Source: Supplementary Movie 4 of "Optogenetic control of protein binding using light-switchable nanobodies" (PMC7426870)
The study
The authors insert a blue-light-sensitive LOV domain (AsLOV2) into loops of nanobodies, small antibody-derived binding proteins, and test whether and how light changes binding to their targets, and whether this can be used in cells and in vitro.

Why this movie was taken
It tests one such nanobody, LaM8-AK74 (anti-mCherry, LOV domain inserted after residue 74), in a signalling assay. A single NIH3T3 mouse fibroblast expresses the nanobody fused to the SOS catalytic domain, which triggers Ras/Erk signalling when at the membrane, and membrane-tethered mCherry; neither is shown. The grey signal is ErkKTR-iRFP, a reporter of Erk activity by location: it leaves the nucleus for the cytosol when phosphorylated by active Erk. Cells were kept in serum-free medium for at least 3 h before imaging. Blue light (450 nm) is switched on and off; a blue box at lower left marks when it is on. One panel, 60X objective, one frame every 30 s; the printed clock (hh:mm) runs from 00:00 to 01:15. Scale bar 10 µm.

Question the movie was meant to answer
Does the distribution of the Erk reporter between nucleus and cytosol change when blue light is switched on or off, and if so, in which direction, how fast and how repeatably?

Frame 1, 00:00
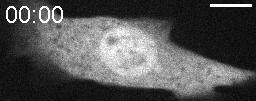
This serum-starved NIH3T3 fibroblast carries a synthetic switch into its Ras/Erk pathway. The SOS catalytic domain loads Ras with GTP only where Ras resides, at the membrane, so the unseen LaM8-AK74 nanobody can drive signalling by holding SOS on membrane-tethered mCherry. Active Ras then works through Raf and Mek to Erk. Blue light changes the fold of the inserted LOV domain, and the experiment asks whether this strengthens or weakens mCherry binding. The only readout is ErkKTR-iRFP: Erk phosphorylation favours its export from the nucleus, while phosphatases let it return, so its position reports the balance of the two several steps downstream of SOS.

No blue box is present, so the cell starts in the dark. The reporter is modestly concentrated in the nucleus, which stands out as a brighter oval containing darker patches, probably nucleoli that exclude it. Erk activity therefore looks fairly low, as expected after starvation, but plenty of reporter remains in the cytosol, so some basal activity is possible. This suggests that SOS is not strongly driving Erk in the dark, though one frame cannot show whether the distribution is steady or still changing, nor which way light will push it.

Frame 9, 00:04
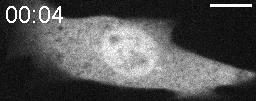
Still in the dark, the fibroblast holds its Erk activity roughly constant. ErkKTR-iRFP stays modestly enriched in the nucleus over these four minutes, and its contrast with the surrounding cytosol varies no more than it does between neighbouring frames. This answers the question left by the first frame: the starting distribution was close to steady, not part of a visible drift.

Steady does not mean idle. The reporter probably keeps shuttling through the nuclear pores, with import and export balanced by a constant, fairly low level of Erk phosphorylation. In other cells, KTRs relocate within several minutes of a change in kinase activity, so a large ongoing swing would probably have begun to show here. The stable nuclear enrichment fits weak SOS signalling in the dark, but it cannot show how much nanobody is bound to mCherry, because Ras-level feedback and phosphatases lie between binding and this readout.

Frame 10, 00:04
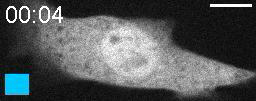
Blue light has now reached the fibroblast, but its Erk activity has not yet visibly responded. The illumination marker appears within the same clock minute, while ErkKTR-iRFP keeps its modest nuclear enrichment and the cytosol looks no brighter relative to the nucleus. With frames 30 s apart, the exposure is probably half a minute at most, so this is the zero point for timing the response rather than evidence of a failed switch.

In isolated AsLOV2, blue light bonds the flavin to a cysteine and the C-terminal Jα helix undocks well within a second. The inserted LOV domain has therefore probably already changed shape, altering the nanobody's grip on mCherry. Any Erk change must still wait for SOS to relocate, Ras and the kinases to adjust, and the reporter to cross the nuclear pores. Stronger binding should empty the nucleus; weaker binding should fill it further, if dark binding was contributing to signalling.

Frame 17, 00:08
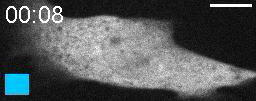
The fibroblast is now switching Erk on: ErkKTR-iRFP leaves the nucleus under blue light. The nucleus keeps its enrichment for the first minute or so, begins to lose it by about 00:06, and by 00:08 is level with the cytosol or slightly below it, so its outline has nearly vanished while the nucleoli still mark its place. The cytosol brightens as the nucleus dims, which fits export rather than bleaching.

The direction suggests that light strengthens LaM8-AK74 binding to mCherry, bringing SOS to the membrane to load Ras. The lag of one to two minutes probably covers the Raf–Mek–Erk relay and the phosphorylation of enough reporter to tip shuttling toward export. The LOV change itself should be far faster, so this timing describes the pathway, not the nanobody. A stress response to blue light could also activate Erk; reversal in the dark would help link it to light but would not alone exclude that.

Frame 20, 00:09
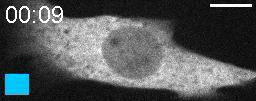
The fibroblast's Erk response has strengthened from balanced to strong nuclear export in about a minute and a half. ErkKTR-iRFP, nearly level across the cell at 00:08, falls step by step until the nucleus is a distinctly dim disc at 00:09, with about two-thirds of the cytosolic signal. Passing the level point matters: simple mixing through the pores would stop at equality, so export must now outpace import. In KTR designs generally, phosphorylation weakens the nuclear import signal and favours the export signal, which explains such a swing.

The nucleus dims equally at its centre and near its rim, so reporter probably diffuses quickly inside it, leaving phosphorylation and pore transit to limit the rate. Export is still running close to its fastest rate, removing more than a tenth of the remaining nuclear signal in the last 30 s, so the cell is far from a plateau about five minutes into light. The cell outline barely changes, so rounding or shrinkage does not explain the loss. This strengthens the case for light-induced SOS recruitment, but reversibility remains untested.

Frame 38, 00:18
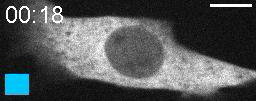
The fibroblast now holds Erk at a sustained high level while the light stays on. ErkKTR-iRFP continues to leave the nucleus until about 00:12, more slowly than during the drop before 00:09, so the response takes roughly eight minutes of light to reach its plateau, with the nucleus at about 0.4 of the cytosolic signal. From about 00:16 to 00:18 the nucleus regains a trace of reporter, a few per cent of the amount lost, so any adaptation so far is very small.

This plateau is probably close to a new steady state, with kinase and phosphatase activity balanced and shuttling biased toward export. In many cells, growth-factor signals fade as receptors are internalised and Erk signalling feeds back on SOS. Recruiting only the SOS catalytic domain bypasses the receptor and that feedback; another light-recruited SOS catalytic domain also gave sustained Erk activity under repeated light (PMC9189677). However, a reporter near its export limit could hide a partial decline in Erk. The remaining nuclear signal may be unexported reporter or blur from cytosol above and below. Whether the state depends on continued light is still untested.

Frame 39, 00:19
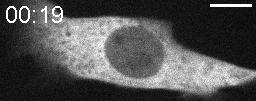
The fibroblast still holds Erk in its high state as the blue light goes off, after about 15 minutes on. The light marker is gone at 00:19, but ErkKTR-iRFP remains depleted from the nucleus to much the same degree as at 00:18, with the cytosol just as bright. This frame therefore sets the zero point for testing whether the signal needs continued light.

Switching off should be slower at the first step than switching on. In isolated AsLOV2, the flavin–cysteine bond breaks spontaneously over roughly a minute, so much of the nanobody is probably still in its lit form and holding SOS at the membrane. Ras-GTP must then be hydrolysed, with help from GAPs, and phosphatases must silence Mek, Erk and the reporter before import can win. If light drives the response, the nucleus should refill within minutes; persistent depletion would point to self-sustaining signalling or lasting stress.

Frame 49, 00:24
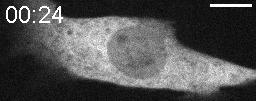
The fibroblast is shutting Erk down in the dark, so its high state does depend on continued light. ErkKTR-iRFP barely shifts for the first minute after light-off, then refills the nucleus gradually from about 00:21. By 00:24 the nucleus is clearly brighter but still dimmer than most of the cytosol. The nucleoli stand out more as reporter returns to the nucleoplasm around them, which argues against simple blur from cytosol above and below.

Reversal supports light-held SOS recruitment over lasting stress or self-sustaining signalling, though a short-lived light stress could also fade. The recovery is slower than the exit: light took the reporter from nuclear enrichment to strong depletion in four to five minutes, while a similar time in the dark has brought only partial return. LOV dark reversion, nanobody release, Ras-GTP hydrolysis and dephosphorylation probably add up to this delay, but the reporter cannot say which step limits it.

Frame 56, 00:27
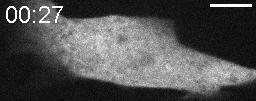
The fibroblast has wound Erk down far enough that nuclear import and export of ErkKTR-iRFP nearly balance, about eight and a half minutes into darkness. The nucleus fills steadily through 00:26, and by 00:27 its border has all but vanished, leaving mainly the nucleoli to mark it. The neighbouring cytosol dims as the nucleus brightens, so existing reporter is moving back in; new synthesis would not dim the cytosol.

The cell has not fully reset, because it began with modest nuclear enrichment. Level signal therefore probably means that some reporter is still phosphorylated, while phosphatases outpace the remaining Erk activity. Passing equality will need net import, which mixing through the pores cannot supply. The cell reached this same level point about three and a half minutes after light-on, so shutdown takes about two and a half times as long, although it started from a more extreme distribution. In the paper's companion movie of the same nanobody in HEK293T cells, most of it returns to the cytosol within about a minute of light-off, so lingering Ras-GTP and slow dephosphorylation probably account for more of this delay than LOV reversion.

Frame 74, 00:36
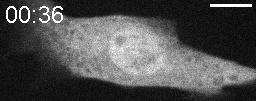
The fibroblast has returned Erk to a low state: after about 17 minutes of darkness, net import again concentrates ErkKTR-iRFP in the nucleus. The reporter passes the level point just before 00:28, tips toward the nucleus from about 00:29, and outlines a distinctly bright oval by 00:33 to 00:35. It then hardly changes, so the cell is near a steady state, but the nucleus holds only about 1.25 times the cytosolic signal, compared with almost 1.4 at the start.

Passing equality requires active import, so phosphatases have probably cleared most of the phosphorylated reporter and restored its import signal. The slow tail is longer than the roughly one-minute reversion of isolated AsLOV2 would suggest, so Ras-GTP decay, dephosphorylation and import probably contribute. The recovery is therefore large but incomplete. Residual Erk activity could keep some reporter in the cytosol; slightly weaker import or a small change in the imaged plane could also contribute. The 15 minutes of light left no strong lasting Erk activation. Repeatability still needs a second light pulse.

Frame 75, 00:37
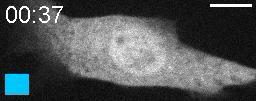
The fibroblast enters its second blue-light exposure with Erk still low. The light marker is back after about 18 minutes of darkness, while ErkKTR-iRFP remains enriched in the nucleus and shows no export beyond frame-to-frame flicker. As at the first light-on, this is the zero point: the LOV domain has probably already switched, but the pathway has not yet moved the reporter.

The cell starts from a somewhat weaker nuclear enrichment than before, about 1.25 times the cytosol instead of about 1.36 at the first light-on, so the two responses should be compared with that difference in mind. LOV photochemistry is reversible, so the nanobody itself should be reusable. The pathway may have changed, however: in other cells, Erk activity induces phosphatases such as DUSPs within tens of minutes, which could make a second response slower or weaker. If the nucleus again empties after one to two minutes and to a similar depth, that would argue against strong desensitisation and make a coincidental first response unlikely.

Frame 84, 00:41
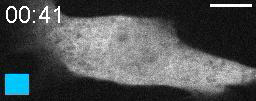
The fibroblast switches Erk on a second time, and ErkKTR-iRFP again leaves the nucleus under blue light. Nuclear enrichment persists for about two minutes, then weakens by 00:40. By 00:41 the nucleoplasm is just below the cytosol, with the nucleoli still faintly marking its place. The cytosol brightens meanwhile, so reporter is again being exported rather than bleached.

The direction repeats the first response, and equality again comes after about four minutes of light. A coincidental burst of Erk activity is now unlikely, and the nanobody–SOS switch evidently remains usable after one full cycle. The match is not exact, however: the lag is up to half a minute longer, and the fastest change in the nuclear-to-cytosolic ratio is only about two-thirds of its first value, while equality comes on time partly because the nucleus started less full. Phosphatases such as DUSPs induced by the first pulse could cause this modest slowing, though the movie does not report them. Whether the second response becomes as deep and sustained remains to be seen, and repeatable stress from blue light is not excluded by this cell alone.

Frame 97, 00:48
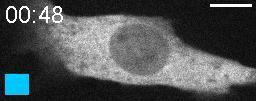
The fibroblast has driven Erk back to a high state that it now holds, about 11 minutes into the second light exposure, but the response is smaller than the first. ErkKTR-iRFP drops fastest around the level point, making the nucleus a distinctly dim disc by 00:43. Export then slows, and from about 00:45 to 00:46 the nucleus settles near 0.62 of the cytosolic signal, whereas the first exposure took it to about 0.41. The approach takes a similar time, roughly eight minutes.

The switch therefore repeats in direction and approximate timing, but not in depth. The cytosol also gains less than before, in proportion to the smaller nuclear loss, and the nuclear border is just as sharp, so less reporter has probably moved; blur alone is a poor explanation, though a small change in the imaged plane cannot be ruled out. Weaker Erk output would fit phosphatases or other feedback left by the first pulse, or less SOS reaching the membrane, neither of which is reported here. The shallower plateau is also less likely to be limited by reporter saturation than the first. Whether this state again collapses in the dark is the remaining test of this cycle.

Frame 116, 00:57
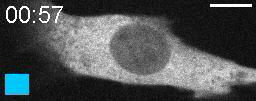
The fibroblast keeps Erk high as long as the light lasts, now about 20 minutes and longer than the first exposure, and its response deepens late. ErkKTR-iRFP stays on its shallow plateau, near 0.62 of the cytosolic signal, until about 00:51; the nucleus then loses a further sixth of its signal and reaches about 0.51 by 00:57, while the cytosol brightens slightly. The export therefore has two phases and does not adapt. The late step still leaves the nucleus less empty than in the first exposure, at about 0.41. It could mean that a feedback restraining Erk is fading or that SOS or Ras-GTP keeps building up, though a small change in the imaged plane could contribute. Continued light probably renews the lit LOV state as fast as it decays, keeping SOS at the membrane.

The cell edge is not entirely still: from about 00:53 to 00:55 a lobe of the lower margin beyond the nucleus, broader and already present at the start of the movie, pushes out by less than a micrometre and gains a sharp corner. Ras can promote protrusion through PI3K and Rac in other cells, but fibroblasts also remodel their edges spontaneously, so one small, late event cannot be assigned to the light. The second shutdown remains untested.

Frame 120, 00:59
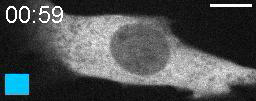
The fibroblast still holds Erk high after about 22 minutes of the second light exposure. ErkKTR-iRFP stays excluded from the nucleus to the same degree from 00:57 to 00:59, at about half the cytosolic signal, with no change beyond frame-to-frame flicker, so the late second phase of export has ended and the reporter is at a plateau.

A flat distribution this late suggests that SOS recruitment, Ras-GTP turnover and phosphatase activity have settled into a steady balance, with reporter probably still shuttling through the pores. It also gives a stable baseline for the second shutdown, so any nuclear refilling after light-off can be credited to loss of light rather than to a decline already under way. The small protruding lobe at the lower margin persists without clear further growth, so the cell is not undergoing a progressive shape change that would complicate the readout.

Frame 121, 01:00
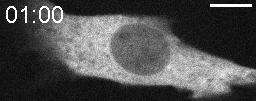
The fibroblast still holds Erk high as the second light exposure ends, after about 23 minutes. The light marker is gone at 01:00, but ErkKTR-iRFP remains as depleted from the nucleus as at 00:59, and the cytosol is just as bright. This is the zero point for the second shutdown. The lack of immediate change is expected: much of the LOV domain is probably still in its lit form, and Ras-GTP and phosphorylated reporter should outlast the light.

The first shutdown provides the comparison, with refilling visible after about two minutes and level signal after about eight. This exposure lasted roughly eight minutes longer, so the cell now also tests whether signalling history matters. A similar time course would suggest that shutdown depends mainly on the current plateau. Faster refilling could reflect phosphatases induced by prolonged Erk activity, whereas slower or absent refilling would suggest that signalling had become partly independent of light.

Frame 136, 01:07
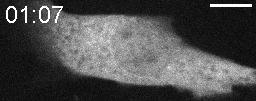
The fibroblast shuts Erk down a second time once the light is gone, so its high state again depends on continued illumination. ErkKTR-iRFP changes little until about 01:02. It then refills the nucleus slightly by 01:04 and more clearly from 01:05; by 01:07 the nuclear border is faint, but the nucleoplasm is still about a tenth dimmer than the cytosol. The nucleoli reappear as darker patches and the cytosol dims, so existing reporter is being imported again.

This course resembles the first shutdown, which had come within a tenth of level at the same time after light-off, but it is slightly slower: refilling gets going later and proceeds a little less steeply, although the nucleus started less empty. Roughly eight more minutes of light have therefore not made Erk noticeably light-independent, nor sped up its inactivation as a large rise in phosphatases would. Slightly more lingering Ras-GTP or phosphorylated reporter after the longer exposure is one possible reason for the small extra delay. The small lower protrusion persists as Erk falls, so its upkeep does not obviously require high Erk activity. Return to nuclear enrichment is still to come.

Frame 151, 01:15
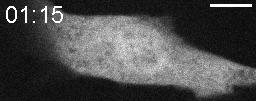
The fibroblast returns Erk to a low state for the second time, as net import again concentrates ErkKTR-iRFP in the nucleus after about 15 minutes of darkness. The reporter crosses the level point at about 01:09, tips toward the nucleus by 01:11 to 01:12, and marks a modestly bright oval around the darker nucleoli by 01:14 to 01:15, at about 1.2 times the cytosolic signal. Phosphatases have probably stripped enough reporter for import to win. The nucleus is still filling slowly, so a final plateau is not shown.

The first shutdown reached level after about eight and a half minutes and the second after about nine, so the longer exposure left little memory in the shutdown. Across two cycles, light empties the nucleus over about eight minutes, less deeply the second time, and darkness refills it over about fifteen. This fits light-strengthened LaM8-AK74 binding that recruits SOS reversibly. Binding was not seen in this cell, but the paper's companion movies support it: the same nanobody moves to the mCherry-bearing membrane in light, and SOS on the oppositely switching LaM8-GG15 turns Erk off in light. Blue light by itself is therefore an unlikely cause, although one cell without its own control cannot settle it.

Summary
The fibroblast uses a light-controlled route into Ras/Erk signalling. Blue light probably strengthens LaM8-AK74 binding to membrane-tethered mCherry, bringing the SOS catalytic domain to Ras; Raf, Mek and Erk then act, and phosphorylated ErkKTR-iRFP leaves the nucleus. Only this last step is visible. In the dark at 00:00 the nucleus holds almost 1.4 times the cytosolic signal, so Erk activity is fairly low. Light comes on at about 00:04; the reporter starts leaving by 00:06, is level at 00:08, makes the nucleus distinctly dim at 00:09 and levels off by about 00:12 near 0.4. After light-off at 00:19, refilling begins at about 00:20 to 00:21, reaches level at 00:27 and settles at about 1.25 by 00:34–00:36. A second exposure from 00:37 repeats the exit (level at 00:41) but less steeply, stopping near 0.62 by 00:46 and deepening to about 0.51 only between 00:51 and 00:57. That is held until light-off at 01:00. The reporter is level again at about 01:09 and reaches about 1.2 by 01:15. Phosphatases and import probably drive each return.

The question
Yes. Light moves the Erk reporter from nucleus to cytosol, and darkness brings it back. Exit becomes visible after one and a half to two and a half minutes, reaches equality in about four and largely levels off in about eight. Return starts after about two minutes, reaches equality in eight and a half to nine and restores enrichment in roughly fifteen. Direction and timing repeat well; size does not, because the second exit is shallower and its fastest rate about two-thirds of the first. 00:00, 00:15, 00:36, 00:48, 00:57 and 01:15 show the states. The movie answers clearly for this one cell. Binding was not imaged here, but companion movies support the mechanism: in HEK293T cells the same nanobody moves to the membrane by the first frame in light and mostly leaves within about a minute of darkness, and in another fibroblast SOS on the oppositely switching LaM8-GG15 turns Erk off in light. Blue light alone is thus an unlikely cause, and the slow shutdown lies probably mostly downstream of nanobody release.

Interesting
First, the reporter's swing is smaller in the second cycle at both ends: dark enrichment falls from about 1.4 to 1.25, then 1.2 and still rising, and light depletion from about 0.4 to 0.5–0.6. The cytosol gains less in proportion, and the nuclear border stays sharp, so blur alone is unlikely. Residual Erk activity in the dark and feedback in the light are possible. Confidence is high for the difference, low for its cause; measure ratios in many cells over several pulses, with and without a Mek inhibitor, a DUSP inhibitor and focus control.

Second, Erk output does not decline during about 23 minutes of the second light exposure and even rises late; in the first it slips back by only a few per cent. The catalytic domain may escape feedback on full-length SOS, as another light-recruited SOS domain gave sustained Erk activity (PMC9189677), or the reporter may hide a decline. Confidence is high for the lack of adaptation, low for its cause; test graded light, phospho-Erk staining and full-length SOS.

Third, the nucleus shifts about 3 µm toward the narrow end of the cell, mostly in the first half hour, and a lower lobe present from the start changes shape. This could be slow migration, possibly Ras-driven, or partly stage drift. Confidence is moderate for the shift, low for a light link; track many cells against fixed beads, with light, darkness and a non-binding nanobody.

